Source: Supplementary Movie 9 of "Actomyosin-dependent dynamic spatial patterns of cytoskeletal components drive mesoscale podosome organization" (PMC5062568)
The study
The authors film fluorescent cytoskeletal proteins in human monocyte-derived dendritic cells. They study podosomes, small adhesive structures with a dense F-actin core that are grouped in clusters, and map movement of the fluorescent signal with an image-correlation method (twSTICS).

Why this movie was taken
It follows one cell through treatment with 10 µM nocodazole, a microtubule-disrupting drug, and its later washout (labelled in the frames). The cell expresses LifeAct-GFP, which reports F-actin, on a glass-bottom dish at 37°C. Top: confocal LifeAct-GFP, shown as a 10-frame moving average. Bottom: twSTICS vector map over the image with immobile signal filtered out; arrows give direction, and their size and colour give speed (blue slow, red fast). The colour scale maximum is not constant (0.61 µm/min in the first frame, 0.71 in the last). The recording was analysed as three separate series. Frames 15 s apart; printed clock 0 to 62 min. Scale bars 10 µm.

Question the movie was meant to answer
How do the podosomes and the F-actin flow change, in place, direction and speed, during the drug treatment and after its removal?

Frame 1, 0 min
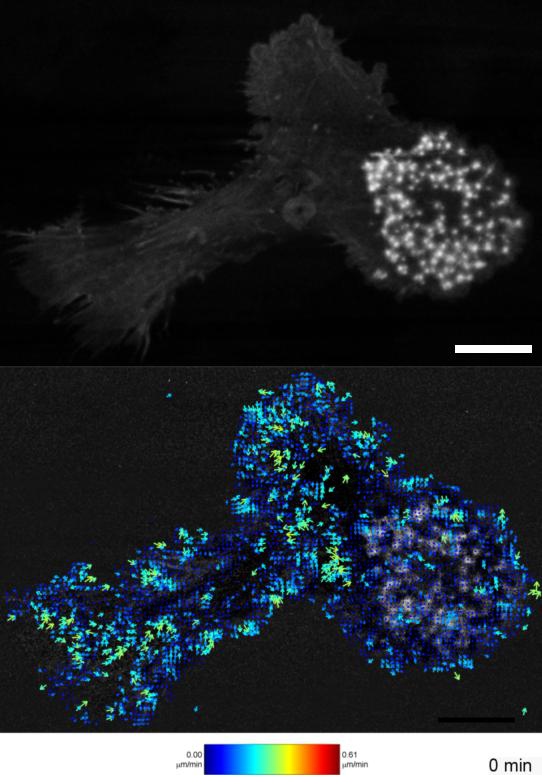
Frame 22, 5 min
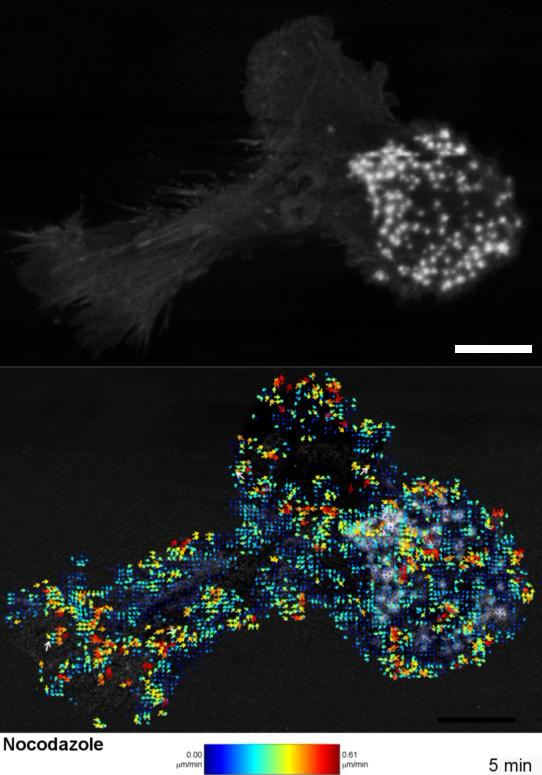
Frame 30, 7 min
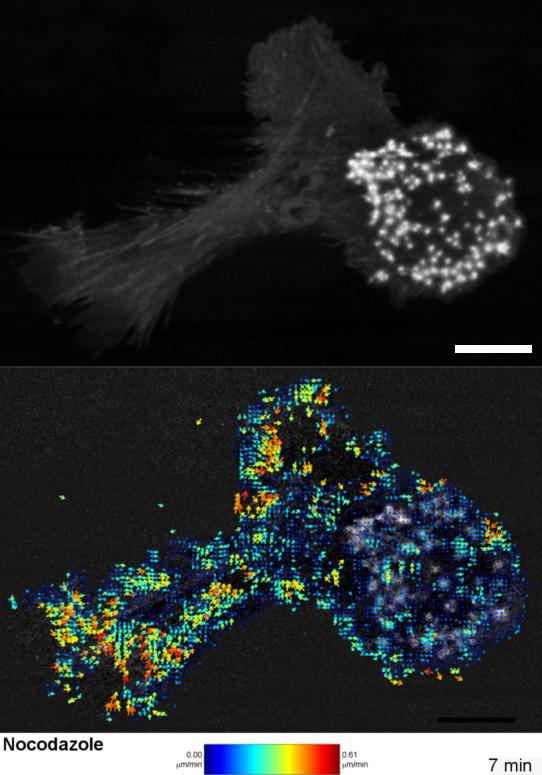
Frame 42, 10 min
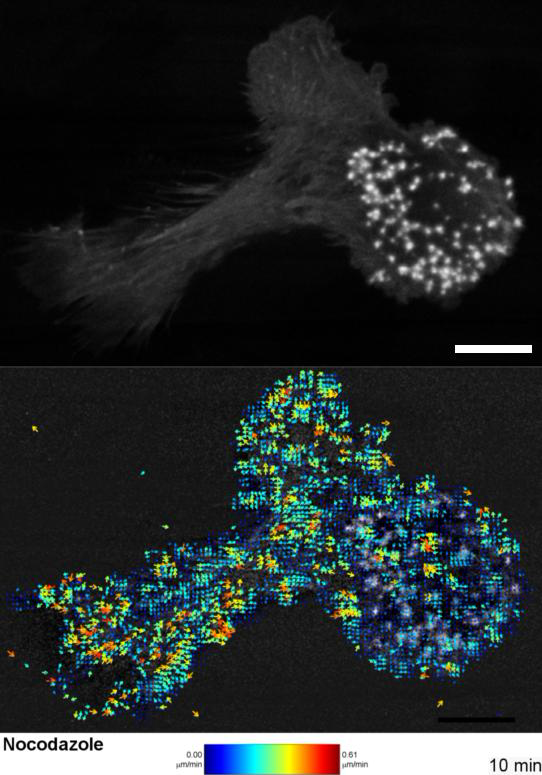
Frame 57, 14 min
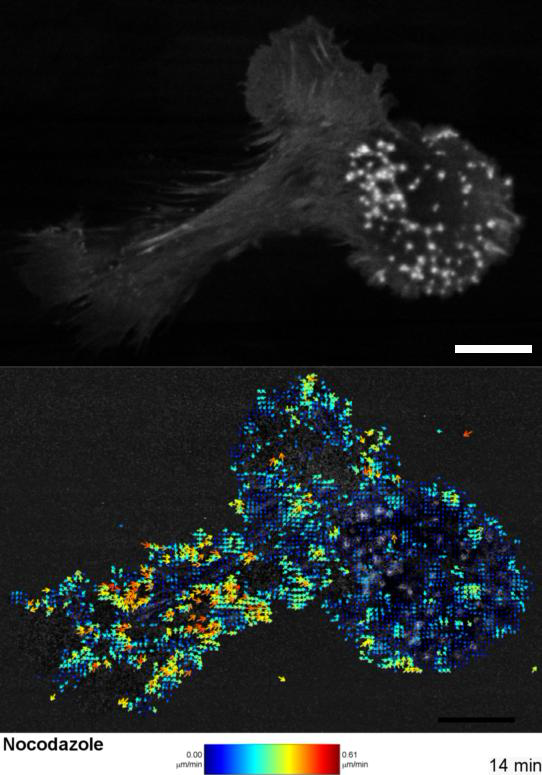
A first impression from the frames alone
The cluster relocates by loss and reassembly rather than by travelling. Seen: baseline cores fill most of the lobe. After washout they return in a smaller area shifted toward the body and upper extension, partly beyond the original body-facing border, and the outer lobe stays empty until 62 min. Most individual cores barely move. Inference: the cell may reposition its adhesive zone by choosing a new assembly site, perhaps set by regrowing microtubules or the centrosome. Recovery in core number is therefore not recovery of place.

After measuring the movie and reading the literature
Podosome cluster re-forms 7–8 µm away after drug washout
In one cell, a cluster of adhesive podosomes dissolved by a microtubule drug came back after washout smaller and about 7–8 µm nearer the cell body, built from new podosomes rather than moved ones; untreated cells in the same paper shift their clusters by similar amounts in an hour.

The first reader's description holds in this one cell. Podosomes fill a broad lobe, dissolve over about 20 min of nocodazole, and after washout return in a smaller area nearer the cell body and upper extension. The centroid moves 7-8 µm, area falls from 329 to 238 µm², and 45% of the original territory is re-covered at the end. The cell did not drift.

The cluster did not travel as a body. Across 545 tracks the median net displacement is 0.29 µm with no common direction; of 89 cores at frame 161 only one predates washout and 66 arose in the preceding three minutes. Tracks could break at the medium exchange, but most new cores start well after it.

The suggested meaning, that the cell chooses a new assembly site, perhaps from regrowing microtubules or the centrosome, is untested: neither was imaged. The reader's own refutation test goes against anything special. In two untreated cells of Movie 1, measured in the same way over 60 min, clusters keep a median 39% and 48% of their territory and shift 7.9 and 4.8 µm, against 36% and about 8 µm here; a cell on scratches moves much less. In Movie 12, one of two washout cells returned to its old place and the other formed a cluster beside a scratch. Relocation is therefore neither peculiar to washout nor regular after it.

I looked for a cue. An actin-poor patch seemed to foreshadow the new site. It did not survive testing: before recovery, darkness predicts new cores weakly (AUC 0.57-0.61 at frame 98), no better than distance from the cell edge (0.62-0.68), and randomly rotated and shifted clusters fall on equally dark cortex in 43-46% of trials. The Movie 12 cells do not rescue it. The old core positions do not predict the new ones either (0.47). What remains is a modest tendency to form away from the edge, in keeping with the paper's statement that re-formation starts centrally.

The paper already says that moving clusters advance by assembly in front and dissolution behind, without cores moving, and Fig. 1a shows large relocation in an untreated cell. Fig. 4 shows this same cell only after washout, so the change of place cannot be seen there, and I found no mention of it. "Recovery in number is not recovery of place" is correct for this cell, but it is an unremarked instance of known cluster turnover.

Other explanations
1. An actin-poor patch sets the new site (about 15%). I first favoured this; my own null test did not support it. For: patch centre moves from about (421,199) at f60 to (389,164) at f143, near the new centroid; it holds 65% of f161 cores in about 34% of the eroded lobe region at f143. Against: as a pixel predictor, pre-recovery darkness at f98 gives AUC only 0.57-0.61 for f161 cores, no better than distance to edge (0.62-0.68). Rotated and shifted copies of the cluster were as dark or darker in 43-46% of trials at f98, 27-30% at f143 and 79-85% at f78. For f249 cores darkness reaches 0.62-0.70, still 18-26% in the null. In Movie 12 cell 1 darkness predicts only late (AUC 0.35 at f110, 0.50 at f130, 0.77 at f180) and equals edge distance; in cell 2 it is 0.49-0.60 before cores appear. So 0 of 3 cells show darkness clearly outperforming edge distance beforehand.

2. Regrowing microtubules or centrosome choose the site (about 15%). Not tested by any marker; neither supported nor excluded.

3. Nucleus or organelle position (about 20%, may overlap with the best explanation). No marker.

4. Scratch or surface cue (under 10% here): the paper reports scratches as nucleation sites and Movie 12 cell 2 re-forms beside one, but this is plain glass. Not excluded for a local defect: a row of cores is aligned from f161.

5. Old cluster slid as a body (under 3%): tracks.

6. Drift, focus or splice (under 3%): registration.

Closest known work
Nearest: PMC5062568 (source, opened, passages and figures). Same: clusters relocate by core formation and dissolution without core travel, and re-form from a few central cores after washout. Different: never compares old and new site in the washout cell. What is left as new is only that number: 45% of territory re-covered, about 8 µm shift, in 1 cell.
PMC4179490 (opened, passages): in DCs integrin arrays outlast cores, about 17% of sites host returning cores; place memory within a cluster. Here nearness to an old core does not predict new ones (AUC 0.47).
PMC13297140 (opened, passages): mouse DCs, fixed 24 h after washout, podosomes return mainly as clusters at the leading edge; no tracking of place in one cell.
PMC10202956 (opened, no match for nocodazole, washout or cluster movement).

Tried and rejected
Actin-poor patch as predictor of the site: segmentation overlap looked good, but AUC and rotation/shift nulls with three edge margins did not support it. A note on that test: at f1 the null fraction is 0.06-0.20 although podosomes then covered the lobe, so it is weakly sensitive; it fails to support rather than disproves. Darkness does predict in a visible case, Movie 12 once cores have appeared or just before (AUC 0.75-0.77). Drift or splice: rejected. Sliding cores: rejected. First script gave no output and was redone. Segmentation after f161 picks the outer lobe and was not used. Spot counts in core-free frames f130-f180 of Movie 12 cell 1 are noise and were not used. Movie 10 and Movie 12 cell 2 relocation were judged by eye.

